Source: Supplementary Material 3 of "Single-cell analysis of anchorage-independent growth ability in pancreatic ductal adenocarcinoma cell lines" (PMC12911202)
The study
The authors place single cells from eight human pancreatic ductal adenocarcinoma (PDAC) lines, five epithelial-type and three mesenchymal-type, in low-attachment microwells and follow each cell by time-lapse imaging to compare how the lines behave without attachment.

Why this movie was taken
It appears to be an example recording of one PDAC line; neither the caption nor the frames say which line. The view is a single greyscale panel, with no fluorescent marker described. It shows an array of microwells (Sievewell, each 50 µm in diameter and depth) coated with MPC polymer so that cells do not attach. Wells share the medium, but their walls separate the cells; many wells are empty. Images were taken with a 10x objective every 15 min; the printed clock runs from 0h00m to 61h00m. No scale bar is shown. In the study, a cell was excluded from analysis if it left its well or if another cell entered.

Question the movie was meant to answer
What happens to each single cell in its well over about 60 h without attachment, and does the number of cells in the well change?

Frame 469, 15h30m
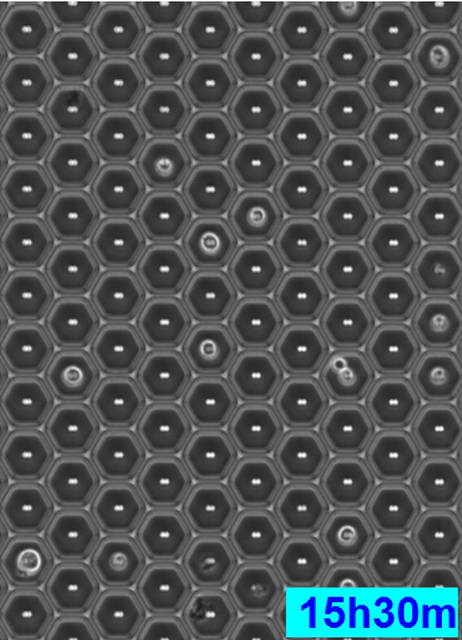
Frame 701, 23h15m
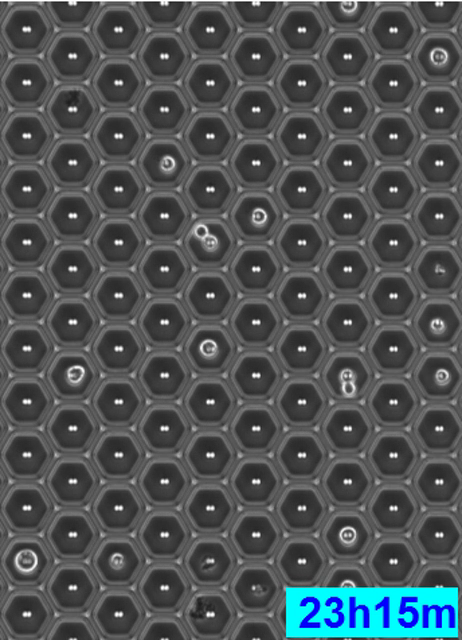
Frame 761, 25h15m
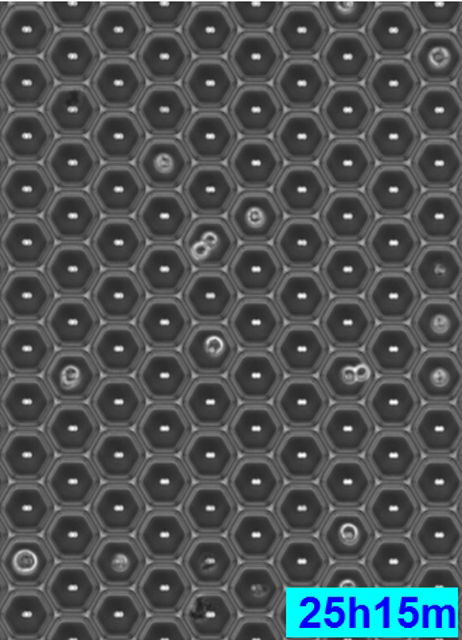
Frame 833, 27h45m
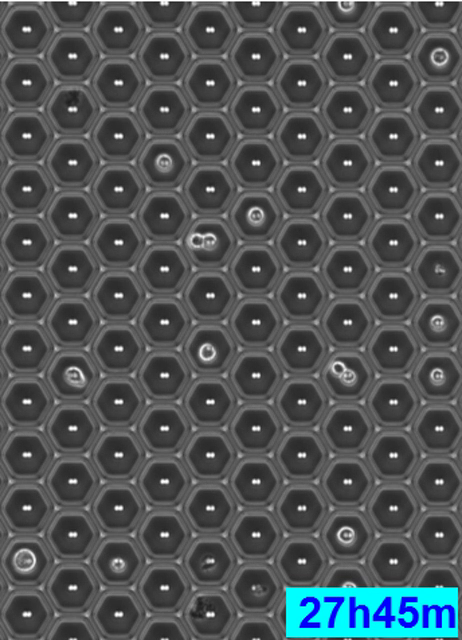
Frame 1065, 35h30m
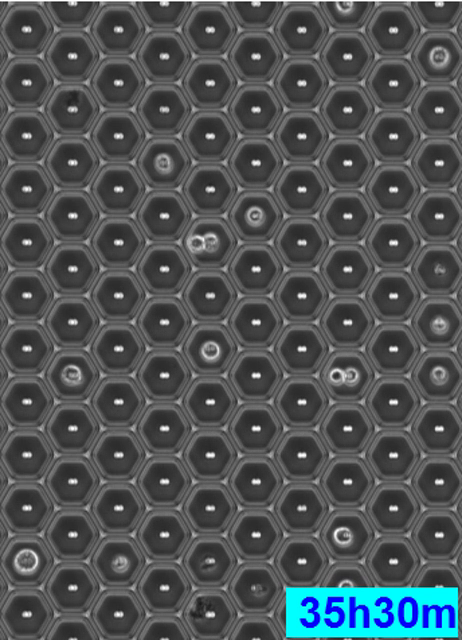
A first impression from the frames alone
Daughters born in suspension do not redivide while older undivided singles still can. Seen: the two older pairs remain two cells nearly 51 h and 41 h after appearing, and the daughters stay smaller than several singles. In the same array, singles divide after more than 54 h in suspension. Inference: the block may act on cells that must pass a whole G1 without adhesion after mitosis, perhaps linked to little growth or to unfinished abscission, rather than on all detached cells. An interesting implication is that first-division ability and repeat-division ability could be separable traits. Only two pairs are informative and the normal cycle length of this unnamed line is unknown.

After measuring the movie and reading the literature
Floating cancer cell daughters seldom divide again
In this movie the four daughters of two floating pancreatic cancer cells stay undivided for 41 and 51 hours while two other cells divide for the first time near the end, but four daughters are too few to show a special block on daughters.

What could not be tested comes first: the normal cycle length of this line, division times across many wells, and any cell-cycle, viability or re-plating assay. Without them the movie cannot decide whether daughters are specially blocked.

What is seen is sound. The field is PK-45P. One cell splits at about 10 h and another at about 19.75 h, and 0 of their 4 daughters divides again in 51 and 41 h. Two other cells first split at about 54 and 57 h.

Four daughters are few. At the singles' rate in this field, 1.6 second divisions are expected with no minimum cycle, and 0.3-0.7 with 24-36 h; seeing none has probability 0.20 and 0.50-0.73. One daughter in MOESM8, from another line, divides after about 41 h in suspension, so a quiet interval of that length does not prove arrest. MOESM9 pairs stay undivided for up to 42 h.

The source table cuts both ways. For PK-45P, 1.1% of dividers reached three or more cells against 3-5% predicted with a 30-36 h minimum cycle, not a significant gap. With no minimum cycle the gap is strong, and with 24 h MIA PaCa-2 also falls short (P=0.003). Pooled by hand over the five epithelial lines and PANC-1, about 4 of 183 divided wells redivided against about 11, 8 and 5 expected at 24, 30 and 36 h (n=280 per line assumed). The model treats cells as equal; if a minority cycles, the true gap would be larger. KP4 reaches 35%, so any shortage is not general to detached PDAC cells.

Poor growth is not a specific cause: daughters do not enlarge, but neither do undivided singles, including one that later divides; a similar measurement detects growth in MOESM8. Abscission is untested. Three pairs looked single again, after about 1.5 h in this movie and about 13 and 16 h in MOESM9 and MOESM8; regression, fusion and engulfment cannot be told apart at 10x. Failed abscission in suspension is known in fibroblasts, and such cells may keep cycling.

In 2 wells (MOESM8 b, MOESM9 a) three cells came from one three-way split, so a count of three need not mean a second division. The paper notes irregular increases without timing them.

The paper already tabulates that second divisions are scarce. The ordinary reading, few cells, slow cycles and a short movie, is about 60% likely; a daughter-specific block stays open at about 22%.

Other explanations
1) A block specific to daughters that must pass a whole G1 without adhesion (about 22%; mechanism untested, no cycle marker). For: points a-d above; known G1 adhesion control. Against: 2 singles first divided at 54-57 h, so probably passed late cycle stages detached, unless slow in G2; 1 MOESM8 daughter did redivide; undivided singles do not grow either. 2) Unfinished abscission holds daughters back (about 8%). For: sisters stay touching; 3 pairs in the movies sampled looked single again: main top-right after about 1.5 h, MOESM9 c after about 13 h, MOESM8 c after about 16 h. Against: cells with unfinished cytokinesis can go on cycling (PMC3741384); both long-lived pairs here stayed two cells. 3) Unhealthy daughters (about 10%): untested, no viability marker; they stay bright, round and mobile.

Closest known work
PMC12911202 (opened; source): nearest; same scarcity of more than two cells, no timing. PMC3741384 (opened, passages): nearest outside the source; detached anchorage-dependent cells accumulate in late G1 or in cytokinesis, while G1-defective cells cycle on despite unfinished cytokinesis and some become binucleate on re-attachment; mouse fibroblast-like cells, no PDAC. PMC5058720 (opened, passages): BJ fibroblasts in suspension fail late furrow narrowing and ESCRT recruitment; no redivision timing in passages read. PMC12191188 (opened, passages): mesenchymal stem cells complete division and increase 6.5-8 fold by 48 h without adhesion. PMC8703172, PMC7213986: abstracts only. Left as new: only the per-well timing (0 of 4 daughters over 41-51 h beside 2 late first divisions), with no demonstrated cause. Searches: checks.

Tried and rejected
First crops were partly misplaced by a coordinate error and redone. Lack of daughter growth as a distinctive cause: rejected, because undivided singles in the same field are also flat. A PK-45P doubling time was sought and not found. Areas in MOESM8/9 use another contrast mode and threshold (empty-well values 69-128), so they serve only as a positive control. Line names for MOESM8 and MOESM9 are uncertain: their fields do not clearly match Fig. 3. My first verdict, 'not supported' at 75% for the ordinary reading, was lowered after weighing the table counts against it.

